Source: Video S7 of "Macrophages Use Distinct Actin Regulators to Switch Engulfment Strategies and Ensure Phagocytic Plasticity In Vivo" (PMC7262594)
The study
The authors film macrophages in living fly embryos as they clear dead cells, and test how actin regulators and the surrounding tissue space affect the protrusions used for engulfment, such as sheet-like lamellipods and finger-like filopods.

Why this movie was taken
Macrophages normally disperse along the ventral midline through a space that opens between the epithelium and the developing CNS. In slit mutants this separation is disrupted and dispersal is severely impaired, so some macrophages sit in confined space while those in the anterior region do not. The embryo is slit mutant, stage 15. Macrophages express LifeAct-GFP (green, F-actin). Dead cells and other tissues carry no separate label here. Single panel, maximum-intensity projection of a spinning disc confocal z stack, one frame every 30 s; printed clock (min:s) runs 00:00 to 30:00. Scale bar 10 µm. White arrows were added by the authors to mark events of interest. The orientation of the embryo in the frame is not stated.

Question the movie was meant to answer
What shape, protrusions, movement and engulfment behaviour do macrophages show in this embryo, and do these differ between cells in different positions?

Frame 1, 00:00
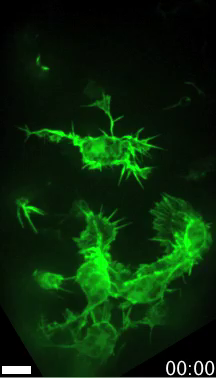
Macrophages (hemocytes) in the fly embryo patrol for apoptotic cells and engulf them by pushing actin-rich membrane around the corpse. Branched actin, built by Arp2/3, typically spreads sheet-like lamellipods, while bundled parallel filaments support finger-like filopods. Normally the cells disperse along the ventral midline once epithelium and CNS separate. In this slit mutant that separation is disrupted, so the movie asks whether cells short of space build different protrusions, and whether they can still move and eat.

LifeAct-GFP shows two morphologies already. One isolated macrophage has a compact body edged with stiff filopods and sends out narrow, branched arms. The longest reaches about 20 µm and ends in a small fork, while another widens at its tip into a little fan, as if a lamellipod forms only where the tissue lets it; that is a guess. The cells clustered together overlap and carry broader protrusions, including a wide fan ribbed by actin bundles, so they probably have more room, perhaps in the anterior region, though orientation is not given.

Rounded LifeAct-poor areas inside several bodies could be phagosomes holding earlier meals, but dead cells are unlabelled and nuclei also exclude actin. A single frame cannot show migration or engulfment.

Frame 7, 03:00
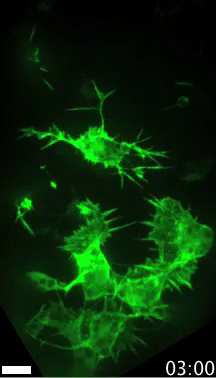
The macrophages are rebuilding their protrusions within minutes while mostly staying put, and the contrast between cells holds. The isolated macrophage's body barely moves. The little fan at its arm tip gives way to a few splayed filopods, one growing sideways by about 10 µm, and on the opposite flank the dense spikes resolve into fewer, longer ones. The fan was therefore transient, which weakens my idea of a pocket of room there. Probably branched actin collapses, leaving bundled filaments that probe narrow gaps.

The clustered macrophages keep making sheets. The ribbed lamellipod persists, and a dimmer neighbour fills in between its thin arms with a broad web of membrane. The sheet bridging two bodies spreads and then withdraws by about 02:30, as its owner becomes more compact.

One clustered cell concentrates F-actin at one end, where a curved rim around a darker hollow is mostly filled in by 02:00. This could be a closing phagocytic cup, but a contracting ruffle or overlapping cells would look similar, so engulfment remains unproven.

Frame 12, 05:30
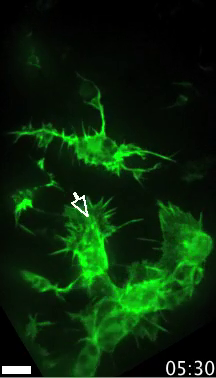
The clustered macrophage now marked by the arrow is polarising and starting to crawl. Its fan first joins the body through a narrow neck, then spreads to roughly twice its width at the tip from about 04:00. The F-actin-rich body lengthens into it while the rear rounds up and advances about 5 µm. Branched actin probably spreads the sheet, with actomyosin pulling up the rear. The arrow's tip lies where the body meets the lamellipod; no closed cup is visible there yet.

Its large neighbour keeps a broad sheet, while actin-rimmed hollows replace spikes at its base. These could be vacuoles or folded, overlapping membrane. The dimmer macrophage withdraws its web, so sheets are short-lived here too.

The isolated macrophage remodels without moving its body. It loses the side branch, extends one flank arm, and gathers F-actin where the opposite arms join. The arm that carried the little fan has grown to about 25 µm and curves around one side of a dim rounded object. That object glows faintly with LifeAct, so a deeper or weakly expressing macrophage fits better than a dead cell, which carries no label. Room to spread and ability to translocate go together so far, though only as a correlation.

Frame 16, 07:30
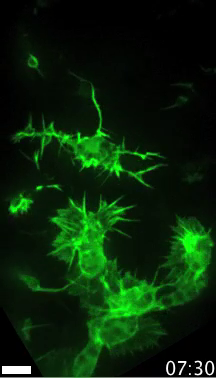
The arrowed macrophage forms small F-actin rings in its body while keeping its lamellipod spread. One appears at the body's front, where it meets the sheet, by 06:00, with a second stacked just behind it at 06:30. Another, about 3 µm across, is clear on the flank at 06:30. The front pair has lost its distinct rims by 07:30, and the flank ring is reduced to an arc. The arrow follows the foremost ring. Branched actin probably closes membrane cups at the base of the lamellipod, then disassembles as vesicles internalise. Without a corpse label, I cannot separate phagosomes from macropinosomes or folded ruffles. The rear advances only 2–3 µm, then stalls, while stiff bundles increasingly rib the sheet.

Its large neighbour withdraws its broad sheet and gathers F-actin at the base from 06:30, probably through contraction or ruffling. A lower clustered cell spreads a fan.

The isolated macrophage only reshapes its arms: the one beside the dim object loses its side flare and another forks. It does not enclose the dim object, and its body stays put.

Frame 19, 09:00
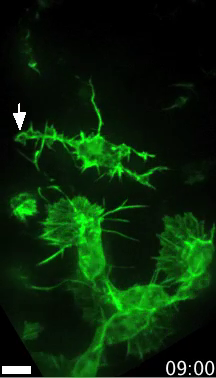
The isolated macrophage may be starting to engulf something at the end of an arm, far from its body. By 09:00 the arrowed tip, spiky at 08:30, has rounded into a small F-actin loop about 3 µm across. If this is a phagocytic cup, even a filopod-rich cell short of space can probably assemble one locally without first spreading a lamellipod. Crossing filopods could look the same, and no corpse is labelled, so it needs to persist or close. The body stays put.

The clustered macrophages show how reversible their sheets are. The large neighbour's F-actin focus disperses from 08:00 as it spreads a broad lamellipod again, so its earlier retraction was a pause, probably followed by renewed Arp2/3-driven growth. The polarised macrophage fills in spikes at its front with sheet, while keeping a few long filopods on one flank. The arc left from its flank ring brightens into a loop again at 08:30, now toward the rear, and dims by 09:00. This is probably the same structure regaining actin, not a new cup. The rear no longer advances. The cell between them withdraws its upper sheet.

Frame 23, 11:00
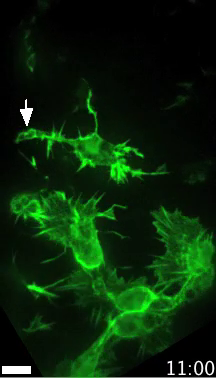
The isolated macrophage's arm-tip loop has persisted and enlarged, which strengthens the case for a phagocytic cup over crossing filopods. It lengthens back along the arm to about 7 µm, and by 11:00 F-actin outlines at least two hollows. Membrane is probably wrapping material locally, although folded ruffles could still look similar without a corpse label. The nearby side branch breaks into dim remnants, probably retracting, while F-actin gathers into a dense tuft on the opposite flank as a fork there withdraws. The body still stays put.

The polarised macrophage resumes crawling: its rear advances about 3 µm, mostly after 10:30, and ends with a bright cortical rim, consistent with actomyosin contraction, so its stall was a pause. Its lamellipod reaches an actin-rich rounded structure, which opens into two rings by 11:00. This structure had its own filopods and ruffles, apart from the polarised cell, since the start, so it is probably part of another macrophage; projection overlap leaves open whether the rings now mix both cells' membranes. The large neighbour keeps its sheet, while the middle cell rounds up with a strong F-actin rim.

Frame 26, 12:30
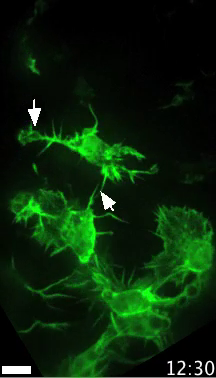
The isolated macrophage and the polarised one are now probing toward each other. By 12:00 each has extended a filopod several µm long, from the actin tuft of one and the front flank of the other. The second arrow marks where the tips come within about 1 µm and stay to 12:30. In other work, fly macrophages whose lamellae collide couple their actin, build tension and then repel, through contact inhibition of locomotion (PMC4398973). Neither cell visibly recoils here, but these are filopods, and tips close in projection need not touch.

The isolated macrophage's suspected cup blurs, yet two faint hollows remain in it, and the inner one shifts nearly 2 µm toward the body by 12:30 while the tip stays. This could be captured material starting inward, or folds sliding. The arm beside the dim object shortens by about 9 µm, more than half of it in the last 30 s, without enclosing that object, while F-actin thickens along the body, which stays put.

The polarised macrophage draws its rear forward about 2 µm into a narrow tail, probably by actomyosin contraction. Its sheet loses most of its ribs, and F-actin concentrates beside the rounded structure ahead, whose two rings blur.

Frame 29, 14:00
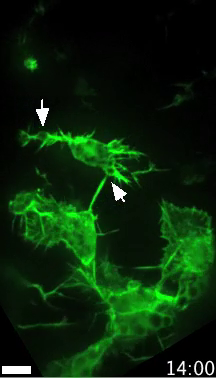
The isolated and polarised macrophages have probably made a real connection. The gap between their filopod tips closes by 13:00, and the bridge then thickens and straightens into a single F-actin bundle about 12 µm long. It draws the polarised cell's corner to a point, suggesting tension. Neither cell recoils; the polarised cell's rear also stops advancing, perhaps because it is tethered by this and a second strand toward the middle macrophage.

Where the bridge meets the isolated cell, its actin tuft opens into a hollow by 13:30 and a ring about 3 µm across by 14:00. This could be a phagocytic cup on a filopod, though folded membrane remains possible.

The two hollows of the arm-tip cup part. The inner one, round and thin-rimmed, moves a further 3 µm toward the body while body and tip stay nearly still; the tip opens into bare prongs. A phagosome moving inward fits best, so this confined macrophage can probably eat through narrow arms. The arm beside the dim object finishes withdrawing into the body by 13:30. The dim object stays behind and shows fine branches of its own, which makes it a deeper or weakly labelled cell and not a meal left uneaten.

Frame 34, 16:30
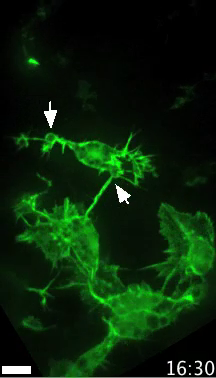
The isolated macrophage is probably hauling a phagosome inward along its arm while it shapes a second cup at the tip. The arrowed hollow moves about 3 µm further from the tip, roughly half of it matched by a small shift of the body in the same direction. The arm beyond thins to a single strand as the separation from the tip grows, so the macrophage is carrying the hollow rather than just retracting the tip. Its F-actin rim, thin at first, sharpens by 15:30–16:00; actin may be reassembling on the vesicle or lining the stretched membrane around it.

At the tip, the open prongs curve around another hollow from 14:30 and form an almost closed ring about 4 µm across by 16:00. It may be the outer hollow of the original cup rounding up again, or a fresh capture.

The ring at the bridge persists until about 16:00, then F-actin partly obscures it. This favours a phagosome over a passing fold, though no corpse is labelled. The bridge lengthens about 3 µm without breaking, so the contact holds without repulsion.

The polarised macrophage, still joined to the middle cell, stops advancing. Its sheet breaks into spikes and actin foci, probably as tension or reduced branching destabilises the lamellipod.

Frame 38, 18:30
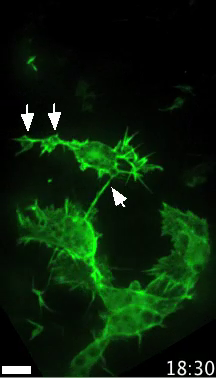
The isolated macrophage holds its second suspected cup at the tip of the same arm, where the new arrow points from 17:00. The F-actin ring, about 4 µm across, is fully closed at 17:00–17:30, then flattens against the arm's strand and dims, leaving a faint hollow with a ragged edge by 18:30. Actin disassembly after closure fits, as would an aborted cup; no corpse label settles it.

The earlier hollow moves only about 1.5 µm closer to a stationary body, and the tip ring drifts the same way, so for now neither gains much on the other. The inner hollow is hard to see by 18:30 as F-actin crowds around it, so delivery to the body is unproven. The ring at the bridge is clear again, supporting a lasting vesicle. The bridge holds its length but thins, probably losing bundled filaments.

The polarised macrophage refills its spiky front with sheet while its rear cortex brightens, yet it barely advances. Its large neighbour also spreads a lamellipod toward the lower cells.

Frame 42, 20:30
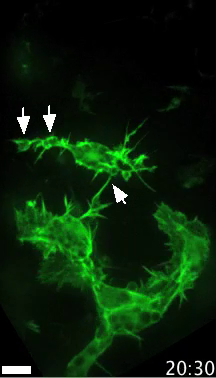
The isolated macrophage still seems to hold its meals in the arm: the inner hollow regains a clear F-actin rim at 19:00, so actin crowding had masked it, but its distance from the body hardly changes, so inward transport has paused. The tip also shows a small ring again by 20:30, making complete disappearance of that cup unlikely, though renewed actin assembly or folding could explain it. Another ring, about 3 µm across, appears by 20:00 on the tuft beside the bridge and persists, a further possible phagosome.

The polarised macrophage builds a small fan along its end of the bridge from 19:00 to 20:00, then the fan breaks into splayed filopods by 20:30. Probably branched actin spread briefly along the contact, then collapsed to leave bundles. Its rear advances about 2 µm, yet the bent bridge holds without repulsion.

The large neighbour's lower sheet contracts into spikes and thick bundles, while its upper lamellipod stays broad.

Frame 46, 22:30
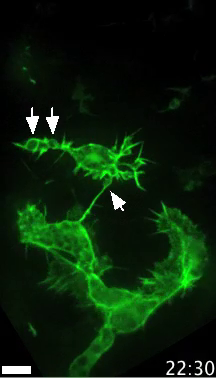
The isolated macrophage now carries its second suspected meal inward. The tip ring sharpens to an F-actin-rimmed hollow about 4 µm across, then moves roughly 3 µm toward the body, fastest in the last 30 s, while the arm's end stays nearly fixed. So this is transport within the arm, not shortening, and it favours an internalised phagosome over a stalled or aborted cup. The inner hollow moves only about 1 µm, by 21:00, so the two vesicles close up, and delivery to the body is still not seen.

The bridge loses its side filopods and straightens by 22:30, probably under tension. At its upper end a teardrop-shaped hollow emerges by 22:00, just outside the isolated cell. The earlier ring is still visible inside that cell's edge, about 4 µm away, so the teardrop is a separate opening on the contact, not that ring drawn outward.

The polarised macrophage narrows its front into a ruffled lobe, and its edges smooth into taut actin-rich borders, suggesting contractile tension. Its large neighbour's upper sheet becomes spikier as F-actin concentrates at its outer base, probably as that region contracts.

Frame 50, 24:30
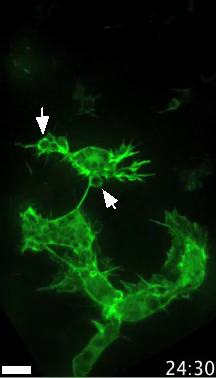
The isolated macrophage keeps hauling its second suspected meal inward. The F-actin-rimmed hollow moves about 4 µm toward a stationary body while a fine filopod still reaches the arm's old tip. It now abuts the inner hollow, which has scarcely moved, so the two vesicles have caught up in the arm. Whether they fuse or reach the body is unseen.

The bridge contact also changes. The teardrop hollow rounds into a closed ring nearly 4 µm across by 23:30 and sits beside the bridge, which rejoins the body directly. This favours a vesicle or cup on the contact over a simple opening in the bridge, though no corpse is labelled. The bridge shortens from about 15 to 11 µm and draws the polarised macrophage's corner out about 4 µm, bowing its border inward. Contractile tension probably drives this, without repulsion.

Among the clustered cells, the large neighbour's outer actin focus disperses. F-actin gathers instead where it meets the middle macrophage, beside a small ring, possibly engulfment or contractile contact.

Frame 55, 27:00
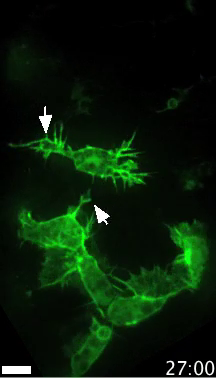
The isolated and polarised macrophages separate, and the polarised cell appears to take the contact ring with it. The ring sits on the bridge's end at 25:30, leaves a gap from the isolated body by 26:00, and retreats with the filopod. By 27:00 it has opened into a forked tip about 5 µm away. It may be the polarised cell's own cup, or cargo pulled across; opening could mean a failed cup or a change of shape in projection. A smaller hollow stays inside the isolated cell's edge, so that cell has not lost its own suspected vesicle. The retreat is gradual, so active retraction fits better than elastic recoil alone.

In the isolated macrophage's arm, the two hollows barely move, become angular and lose clear rims as long filopods spread around them; delivery remains unseen.

The F-actin focus between the clustered cells disperses by 26:00. A ring about 5 µm across then appears in the adjacent lower macrophage at 26:30 and persists, possibly a new phagosome. A lamellipod spreads along the strand joining the large neighbour to the oval lower cell, with its owner unclear, while the large neighbour's outer end shortens and concentrates F-actin, probably contracting.

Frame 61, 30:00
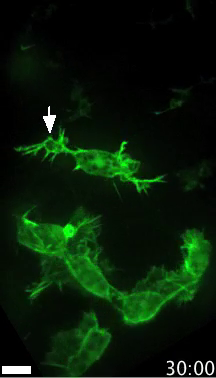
The polarised macrophage probably pulls in cargo from the broken contact. Its forked filopod draws back into the corner by 27:30, a loop reappears there at 28:00, and by 29:30 it is a thick F-actin ring about 5 µm across at the cell edge, tightening to about 4 µm by 30:00. Closing phagocytic membrane fits, although a contracting fold could look similar. Beside it, a lamellipod spreads toward the middle macrophage.

The isolated macrophage gathers its opposite filopods into one forked arm. In the older arm, the inner hollow gains a bright ring at 27:30–28:00, then loses it and is hard to follow; the outer one remains in the arm at 30:00, never visibly delivered. Filopods from this arm also meet a process about 8 µm long from the dim cell at 27:30; it has drawn back by 30:00, a second brief contact.

The lower macrophage's ring shrinks toward its flank and vanishes by 28:30, through coat loss or reopening, as a dim sheet spreads; a gap opens between this cell and the cluster.

Overall, the isolated cell stays filopodial and nearly stationary yet can probably engulf, while clustered cells favour sheets and crawl only modestly. Confinement could explain this, but space was not measured here.

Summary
Macrophages build branched-actin sheets and bundled-actin filopods to explore tissue and enclose dead cells. In this slit mutant embryo, LifeAct-GFP shows neighbours using these differently. The isolated macrophage keeps a nearly stationary body and remodels narrow, filopod-rich arms throughout. At one arm tip a small F-actin loop forms by 09:00 and holds two hollows by 11:00. The inner hollow moves toward the body from about 12:00 to 16:30. The tip closes into a second ring by 16:00, which moves inward from about 21:00 to 24:30 and meets the first. These are probably phagosomes, but neither visibly reaches the body.

The clustered macrophages repeatedly spread and withdraw lamellipods. One polarises and crawls a few micrometres between 03:00 and 12:30, with pauses. Its filopod joins the isolated cell by 13:00, probably a true contact. A new ring forms on the bridge at about 22:00 and leaves with the polarised cell when the bridge breaks at about 26:00. By 29:30 a thick ring sits at that cell's edge, possibly cargo it captured.

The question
The movie answers partly. Shape and protrusions differ clearly: the isolated macrophage is compact, with spiky arms, while the clustered cells make broad sheets plus some filopods (00:00, 09:00, 14:00). Movement differs modestly: the isolated body stays put, and the polarised cell crawls only briefly. Engulfment is probable in the isolated cell, from cup-like rings and moving hollows in its arm (09:00–16:30, 16:00–24:30), and possible in clustered cells (06:00–07:30, 29:30–30:00). Corpses are unlabelled here, so uptake is unproven; in another movie of this study, a similar ring at a narrow arm's tip closes around an Annexin V-labelled corpse. Position probably matters, but orientation and tissue space are not shown, few cells are visible, and there is no wild-type comparison in this movie.

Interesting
1. Suspected phagosomes move along the arm, then stall before the body (12:00–16:30, 21:00–30:00). The labelled corpse in the study's other movie reaches the macrophage body about 2 min after its ring forms, so a hold of over 10 min stands out, though one example is not a control. The narrow arm may be a bottleneck, or cargo may mature there. Movement: confident; phagosome identity: moderate. Test with a corpse label, a phagosome membrane marker and an acidification sensor, and by disrupting microtubules or myosin.

2. The bridge lasts about 13 minutes without obvious repulsion, and a ring leaves with the polarised cell (13:00–26:00). In fly macrophages, repulsion followed contact between the lamellae of moving cells, but not contact with a static cell's lamella (PMC4398973), so a filopodial contact with a near-stationary cell may not trigger it. Alternatively, the cells may be competing for one corpse. Moderate on contact, low on cargo transfer. Test by labelling the two macrophages differently, along with corpses.

3. F-actin rims fade and return on hollows that persist: the inner one at 15:30–16:00, 19:00 and 27:30–28:00, the outer one between 17:30 and 21:00. Actin may reassemble on stalled phagosomes, or the surrounding membrane may ruffle or shift in the projection. Low to moderate. Test with faster, unprojected imaging of actin, Arp2/3 and a phagosome marker, and with Arp2/3 inhibition.

